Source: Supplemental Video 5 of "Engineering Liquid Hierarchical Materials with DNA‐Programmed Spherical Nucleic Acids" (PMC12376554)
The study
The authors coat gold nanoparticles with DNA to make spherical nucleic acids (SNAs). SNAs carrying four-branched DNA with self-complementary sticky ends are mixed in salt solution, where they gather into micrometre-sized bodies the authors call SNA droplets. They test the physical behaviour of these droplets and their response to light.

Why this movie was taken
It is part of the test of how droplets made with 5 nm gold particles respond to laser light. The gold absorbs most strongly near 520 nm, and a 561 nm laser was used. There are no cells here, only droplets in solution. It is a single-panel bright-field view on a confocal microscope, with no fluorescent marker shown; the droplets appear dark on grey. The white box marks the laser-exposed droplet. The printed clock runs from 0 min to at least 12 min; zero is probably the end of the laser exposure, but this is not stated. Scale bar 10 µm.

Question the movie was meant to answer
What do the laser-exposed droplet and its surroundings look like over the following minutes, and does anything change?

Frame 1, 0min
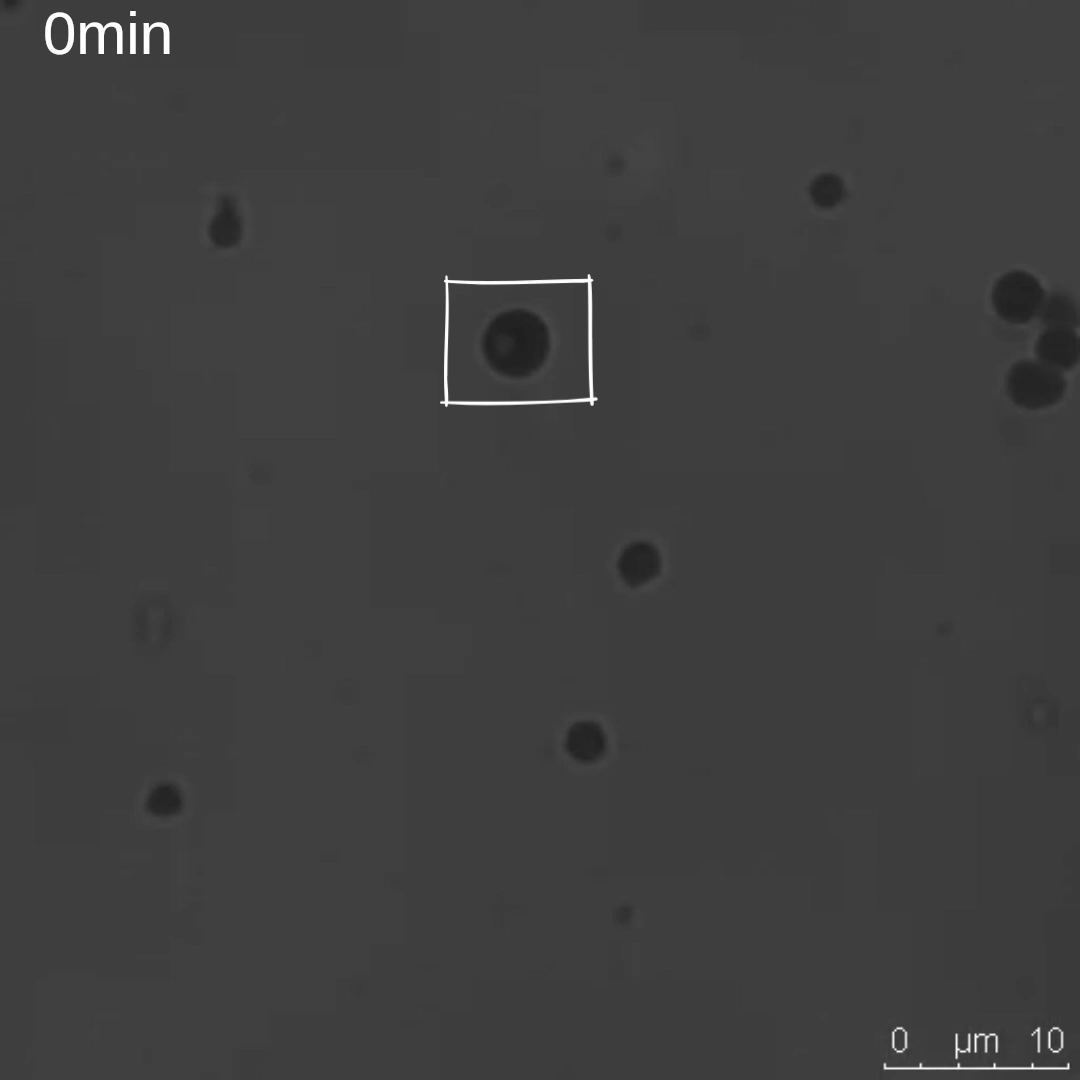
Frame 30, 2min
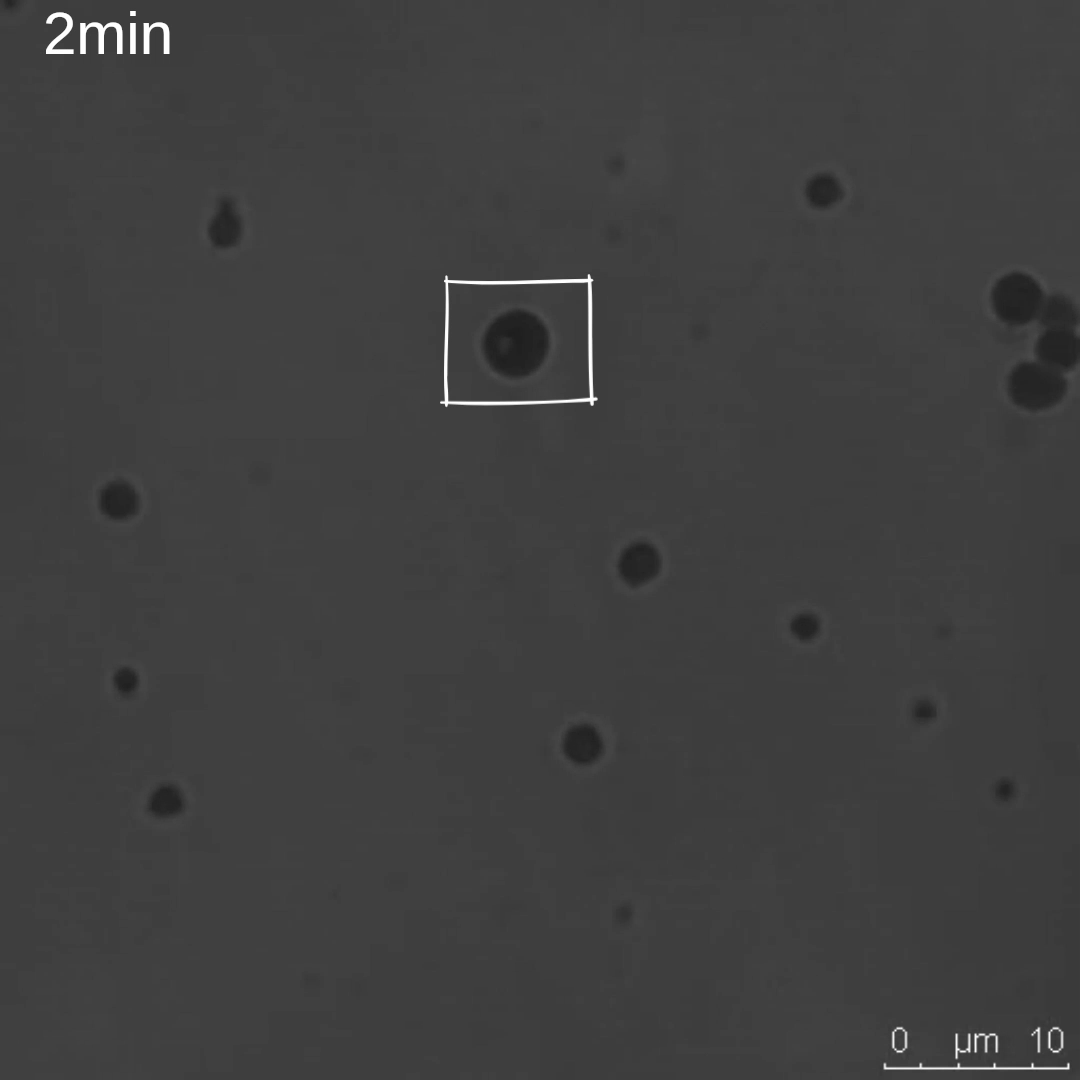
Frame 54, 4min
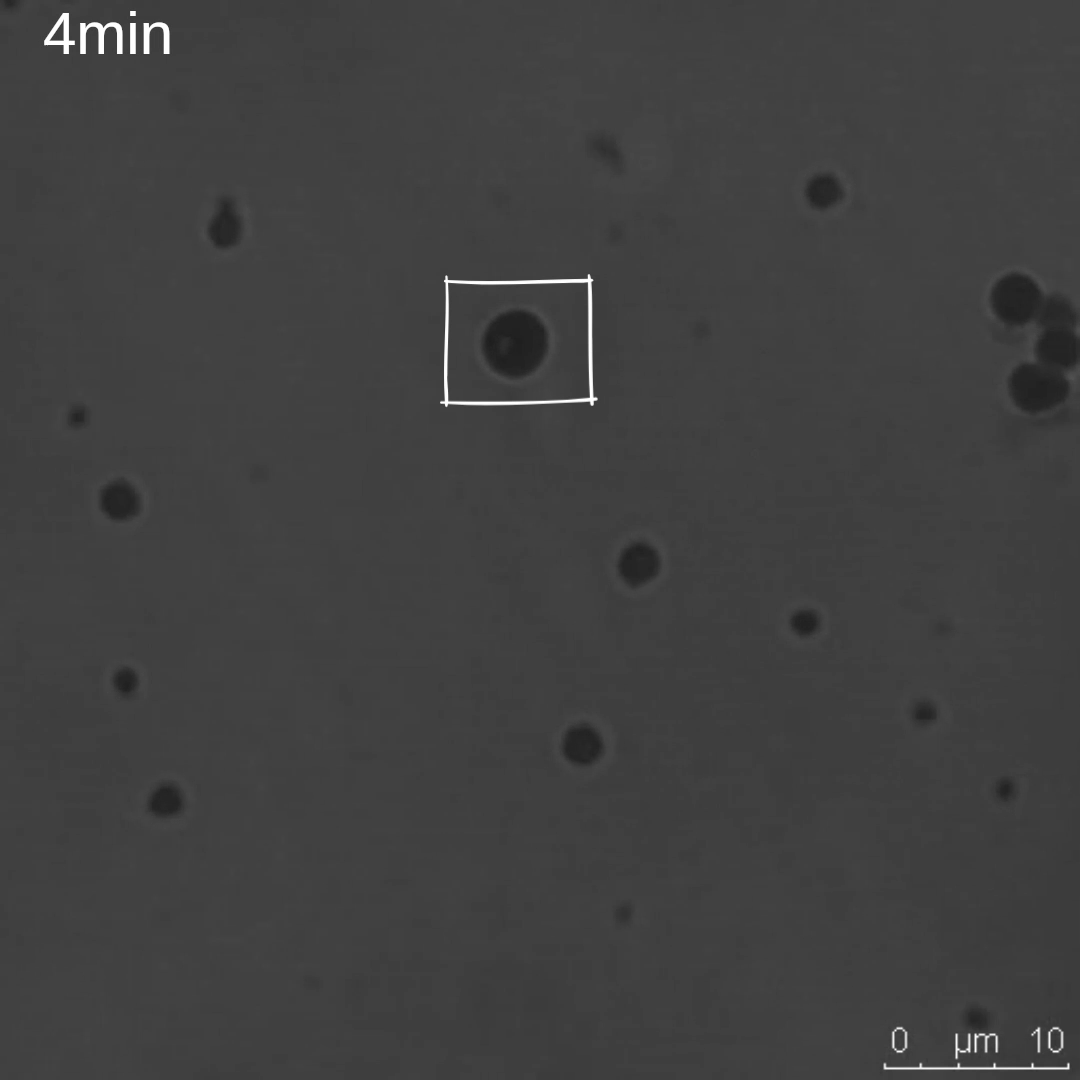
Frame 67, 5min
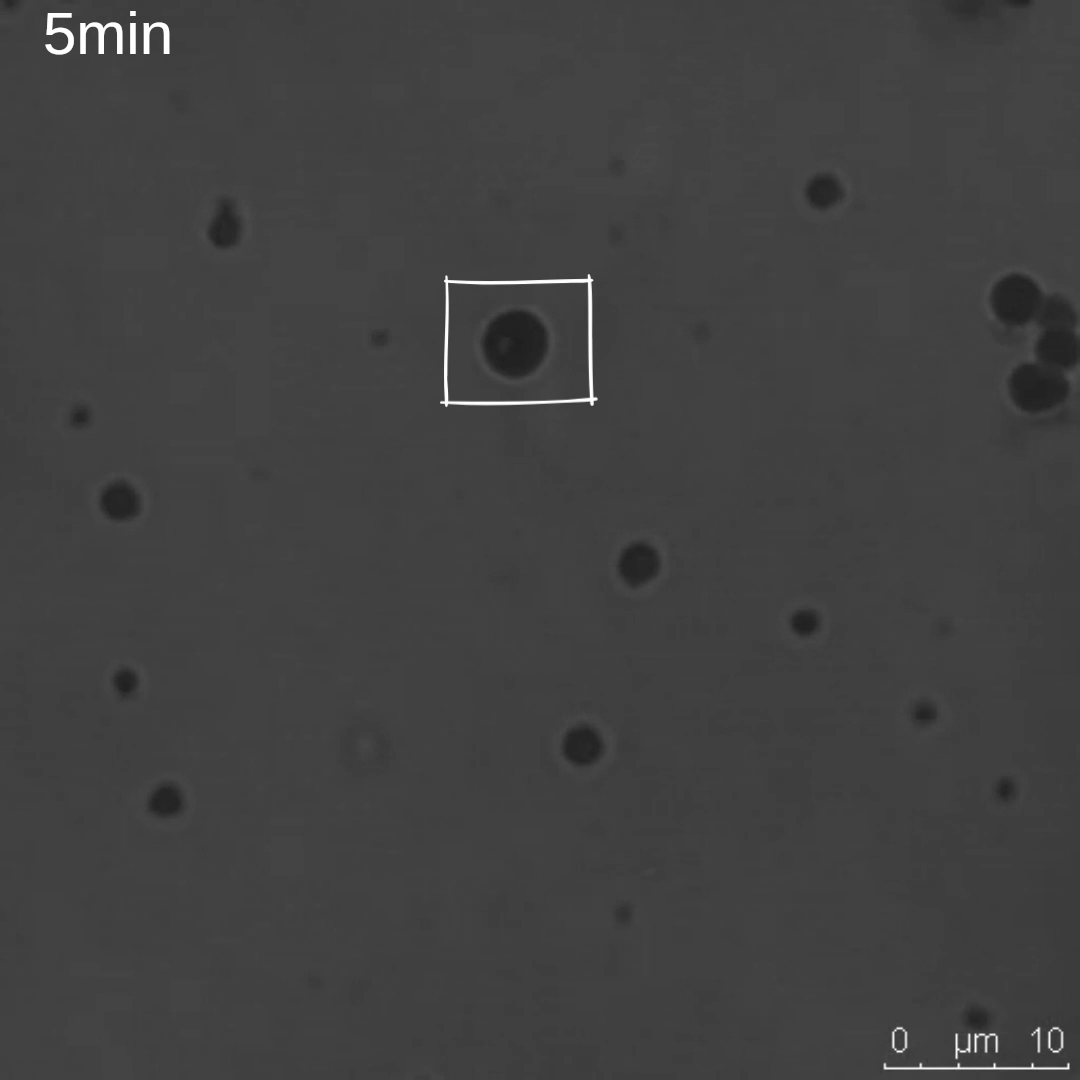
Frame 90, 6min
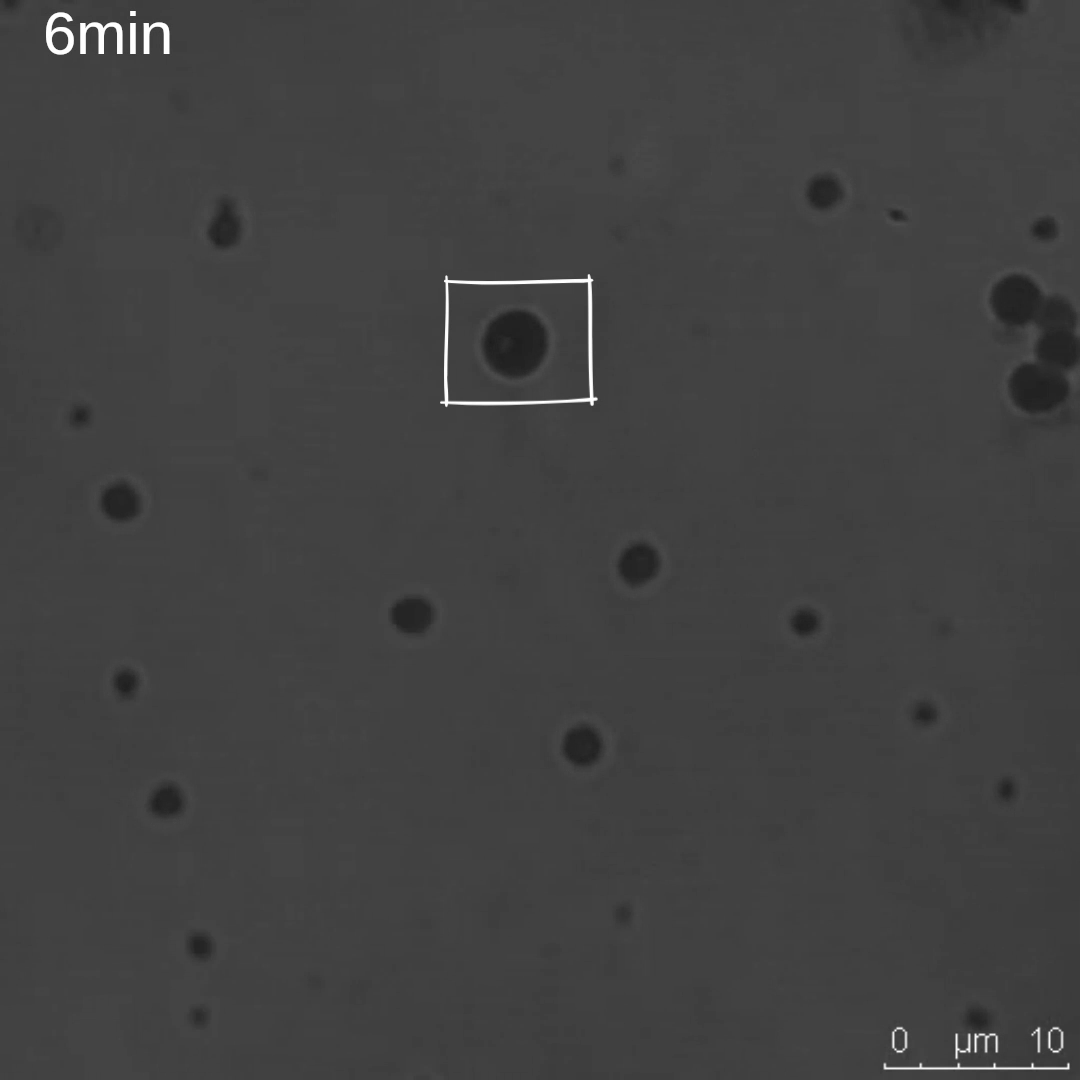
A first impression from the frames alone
Material moves about a micrometre inside a droplet in minutes, yet droplets in contact keep necks and separate outlines. Seen: the spot in the boxed droplet largely closes by 10 min, while the teardrop keeps its neck and the large clustered droplets stay separate through 12 min. Established: a simple liquid with ordinary surface tension should relax such shapes, and in other DNA droplets fusion can be slowed far more than internal mobility. Inference: internal exchange is uncoupled from shape relaxation through low surface tension, a skin of poorly exchanging particles, yield-like elasticity, or glass pinning.

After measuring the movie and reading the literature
Droplets mix inside but barely change shape
In droplets made of DNA-coated gold particles, a laser-made spot in one droplet half fills in about 7-8 minutes, while one nearby teardrop and one cluster of touching droplets keep their outlines for 12 minutes; the cause is untested and sticking to the glass could explain it.

First, what is missing. No movie contains a fusion event, no droplet was followed off the glass, and exchange and lasting shape were seen in different bodies. Cause is therefore untested.

These droplets are networks of gold particles linked by short sticky DNA ends. Particles can swap places inside a droplet, and the whole droplet can flow towards a sphere. The first reader saw the first motion but hardly the second, and the pixels agree. In 1 of 1 exposed droplet, a spot about 1 µm wide loses two thirds of its contrast, half of that by 7-8 min. The distance to cover is nearer half a micrometre. Movie S3 is the fluorescence channel of this same field, so it is not a repeat.

In 1 of 1 teardrop the aspect ratio is 1.63 at the start and 1.64 at the end. In 1 of 1 cluster the outer lobes do not approach and its lower two-lobed body stays at 1.29. Fluorescence seems to show the teardrop rounding, 1.43 to 1.20, but its tail fades no more than isolated droplets elsewhere, so focus drift or imaging bleach explains it.

This is not in itself a contradiction. The paper already reports slow fusion, 10.26 min/µm, with slow internal diffusion. Together they imply roughly 200 Pa s and 0.3 µN/m, an ordinary thick, low-tension liquid. Uncoupling is not shown.

The teardrop is slower still. At the published rate it should reach 1.22-1.27, and the same measurement detects such a change in synthetic droplets. Its time is at least about an hour, five times the prediction. Against a general arrest: of 2 other mildly non-round isolated bodies, one hardly changes and one rounds part-way. Against anything special to gold: in all-DNA Movie S2, 3 of 3 neighbours become less round, with shrinking outlines, though the bleached droplet there refills. That favours glass contact or focus effects. In Movie S4 one three-lobed body does not round in 4 min.

The nearest published case is trapped FUS condensates, distinct yet mobile inside; DNA droplets also differ in fusion speed with similar mobility. What is left is one gold-DNA teardrop slower than its own published rate: a possible new case of a known kind. Figures 3, 4 and 5 were viewed; S24 and S25 could not be displayed. Tracking contacts for hours on passivated glass with two colours would decide it.

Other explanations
1. Glass pinning, alone or with the above, about 30%. For: bodies settle and stay put; in Movie S2 3 of 3 all-DNA neighbours also fail to round although a bleached droplet there refills by 3 min. Against: no side view, not tested.
2. Kinetic arrest or a poorly merging surface while the inside exchanges, about 20%. For: teardrop at least 5x slower than the paper's rate; cluster centres do not approach. Against: 1 teardrop and 1 cluster; 1 of 2 mild bodies partly rounds; all-DNA control also fails to round; paper says other droplets fuse.
3. Overlap in projection, about 10%. Against: the confocal section has the tail bright at the start (168 of a clipped 234) and the cluster as one C. For: tail is paler in bright field (14 vs 21). Clipped display cannot show joined interiors.
4. Real rounding seen in fluorescence (1.43 -> 1.20): rejected, about 5%. The tail fades to 0.42 of its start, isolated small droplets to 0.30-0.35.
5. Compression hiding change: partial only; the predicted edge shift of several pixels should be coded (inference).
6. The bright spot is bleached Cy3 in transmitted 561 nm light rather than missing gold: possible, untested; it would still show exchange of dye-carrying particles.
Probabilities overlap because causes can combine.

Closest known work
Nearest: PMC8811844 (opened; FUS kinetically trapped condensates, 2021): touching droplets stay distinct while bleach recovery inside takes about 20 s. Same: mobile inside, no merging. Differs: protein, with two-colour and annealing tests. Left as new here: only that 1 teardrop of gold-DNA droplets is slower than its own published fusion rate.
PMC10044877 (opened; Sato and Takinoue 2023): DNA droplets with a 28-fold difference in fusion without a comparably large difference in mobility. Differs: no gold, higher temperature, fusion completes.
PMC12376554 (source, opened): slow fusion and recovery, not the unrelaxed teardrop.
PMC11289419 (opened passages): RNA nanostars, 57.81 min/µm or no fusion in 3 h, but no significant recovery inside.
PMC11788481 (opened passages): simulated arrest of merging by long-lived sticker bonds.
PMC12928539 (opened passages): fusion and mobility slow together with longer sticky ends.
Jeon 2018: not opened.

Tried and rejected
Fluorescence rounding of the teardrop as relaxation (tail fades like isolated droplets). Rising solidity of the fluorescent cluster 0.858 -> 0.910 as fusion: area grows 16% in a clipped display and a small body arrives. Newcomer beside the teardrop as a non-fusing contact: 0.9 µm gap. Two-lobed newcomer on the left, 1.24 -> 1.19 in 2 min: too short. Apparent rounding of the cluster's lower body, 1.31 -> 1.25 in a check, came from differing thresholds; normalised it is 1.29 -> 1.29. Movie S2 as a positive control for rounding: failed, 3 of 3 become less round. Bright-field exponential fit: not identifiable. First patch measurements in a check were misplaced and discarded; redone in a check.

